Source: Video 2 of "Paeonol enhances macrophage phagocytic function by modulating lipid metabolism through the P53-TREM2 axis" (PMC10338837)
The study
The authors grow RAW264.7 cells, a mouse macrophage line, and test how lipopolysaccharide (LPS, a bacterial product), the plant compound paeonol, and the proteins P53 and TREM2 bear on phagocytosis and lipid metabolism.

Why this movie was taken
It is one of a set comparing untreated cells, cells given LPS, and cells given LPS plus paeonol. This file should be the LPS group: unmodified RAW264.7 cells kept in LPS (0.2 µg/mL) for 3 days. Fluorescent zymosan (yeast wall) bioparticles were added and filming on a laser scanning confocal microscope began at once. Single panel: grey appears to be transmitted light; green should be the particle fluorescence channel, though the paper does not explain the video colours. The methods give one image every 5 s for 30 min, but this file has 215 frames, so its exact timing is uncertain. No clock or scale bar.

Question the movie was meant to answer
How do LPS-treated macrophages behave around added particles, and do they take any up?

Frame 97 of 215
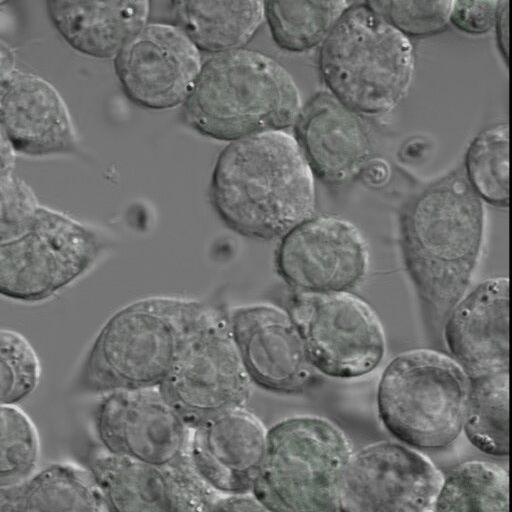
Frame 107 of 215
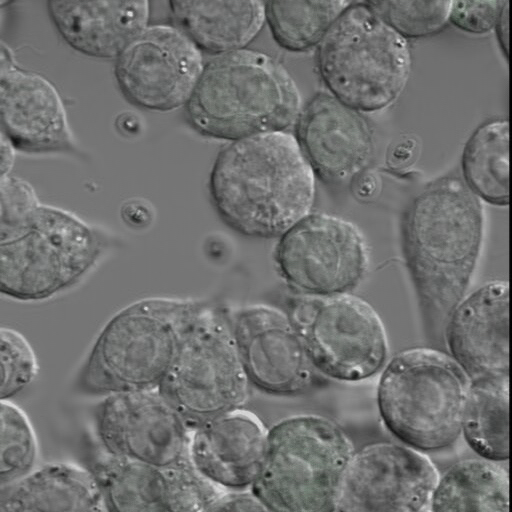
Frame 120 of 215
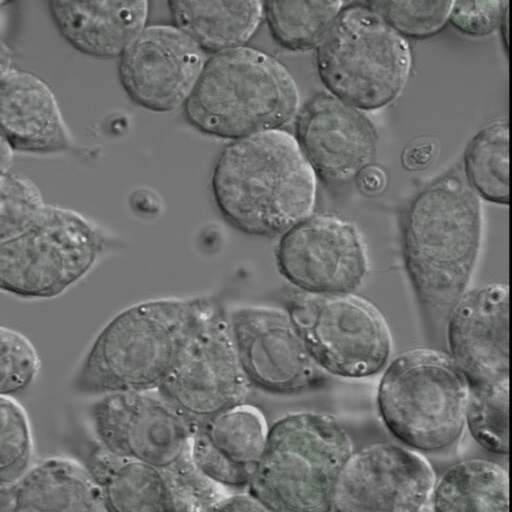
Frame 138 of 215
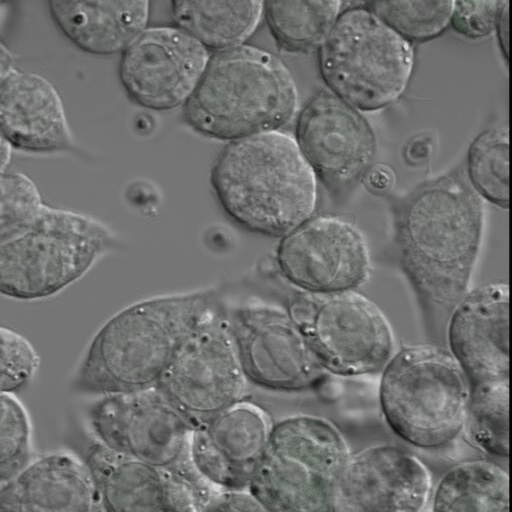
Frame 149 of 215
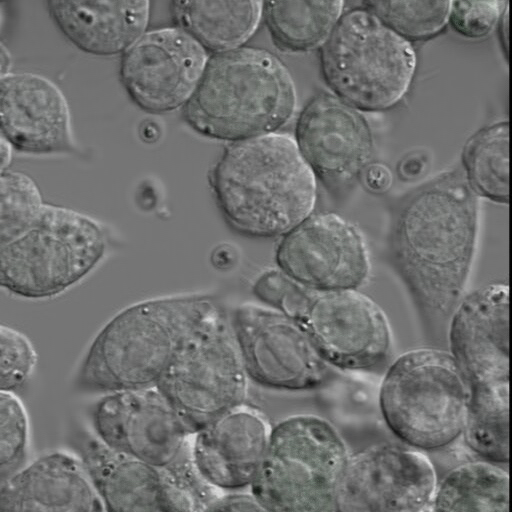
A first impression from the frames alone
A bound particle seems to pass from one macrophage to its neighbour without being engulfed. Seen: one body sits at the first macrophage's margin for about half the movie. After the spindle cell lays a folded sheet against it (97-107), the body stands further from that margin. It is joined by a second body by about 159, and the two shift together alongside the spindle while the first cell grows a pointed taper toward the gap it left. Known: a firmly bound yeast-wall particle normally goes on to a cup in one cell. Inference: two phagocytes may compete for or hand over a loosely held particle, with neither crossing the engulfment threshold. Flow, or both bodies resting on an unseen thin sheet of the spindle cell, could give the same picture.

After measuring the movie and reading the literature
Bound yeast particle leaves one macrophage toward another
In one event in one film of LPS-treated macrophages, a yeast-wall particle that had clung to one cell came away toward a neighbouring cell, together with a second particle that the neighbour had apparently caught with a thin thread; what pulled it away was not tested.

What is missing comes first: nothing here shows which cell's membrane touches the particle. That needs a membrane label, z-stacks and a pulling or flow test, and none is possible on this file. The claim rests on 1 event in 1 of 6 movies.

Seen. A yeast-wall particle (A) stays at the edge of a small macrophage for about 180 frames without visible wrapping. It is restrained, stepping 0.9-1.7 px per frame over most of the film, apart from a push at about 97-112; three of three loose bodies step 4.5-5 px. A sheet from a spindle-shaped neighbour reaches A at about 96-98, folds between A and a free particle (B), and meets B at about 109-113. B's steps then fall from 4.3-4.5 to about 2 px, a thread links it to the spindle at about 127-140, and it ends beside A. This capture, which the first reader missed, is the best-supported part.

Corrected. A does not leave after the fold: it returns and stays until about 183. Over 183-201 A and B shift 15-16 px toward the spindle on short, low-jitter paths, while three of three free bodies go other ways. The first cell's wedge came before the departure.

Against a tow by the spindle. Its edge had receded about 10-12 px at 163-175 without moving A. The jump at 184-187 is large on one line and small on two others, and B had started to move before it. The nucleus moved only (+5,+4) px, and step correlations with A are 0.06 and 0.40. A-B correlation (0.46, 0.24) is no better than that of a free pair (0.50, 0.42). Free bodies also shift 12-18 px in 18 frames, so distance alone proves nothing. The reader's test is therefore mixed: the pair's displacement does not match free drift, but neither does it cleanly follow the spindle.

I keep a tow as most likely (50%), with passive release of A while stuck to B next (27%). Competition is not shown. 'Not engulfed' holds only for this plane and duration; near-zero green cannot test it.

The other five movies were sampled by eye and gave 0 clear repeats. The passages read and Figures 1 and 3 do not report the event. Zymosan shuttling between phagocytes is known for swallowed cargo, and thin-process capture for bacteria (abstract). What remains is one suggestive case with an external particle.

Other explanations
1. The first cell lets go and A, stuck to B or resting on an unseen sheet, shifts passively (about 27%). For: edge recession at 163-175 did not move A; A-B co-movement is no better than that of a free pair with no cell between them. Against: A never regains free motion.
2. Competition, both cells binding A directly (about 13%). For: the sheet reaches A from about 96. Against: A stays some 75 frames after the fold; no membrane resolved on A.
3. Flow, drift or focus (about 5%). For: the size of the shift is within free-body range. Against: three of three free bodies go other ways; field is steady.
4. Both bodies stuck to glass (about 5%). Against: both move 15-16 px together.

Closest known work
Nearest opened: PMC6746390 (search passages only), neutrophil-to-macrophage 'shuttling', shown also with about 3 um zymosan and in mouse cells in vitro. Same: zymosan changing phagocytes, with tethering. Different: cargo already swallowed, donor a neutrophil, tether between the cells. Left as possibly new: an external particle leaving one macrophage toward another; 1 event, change of owner unproven.
Abstract only: PMC3791455, macrophage filopodium hook and lamellipodium shovel; same capture by thin processes, but bacteria on a surface. PMC9302974, Dragotcytosis; expelled then re-taken Cryptococcus. PMC3809565, Candida with mixed phagocytes. PMC1564038, two zymosan particles on one macrophage.

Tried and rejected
Ring-template track of A was offset by several px, used only for trend. Forward track of B was lost to a spindle vesicle after about 112-120; backward track used for 124-159. Frame-to-frame registration wrapped on the black frame; totals discarded. Edge finder at y=206, and sometimes y=212, flips between edges; kymograph read alongside. Green on A is near zero, so fluorescence cannot test uptake. Size of displacement as evidence was rejected because free bodies move as far. All tool calls are spent, so no further test could be run.

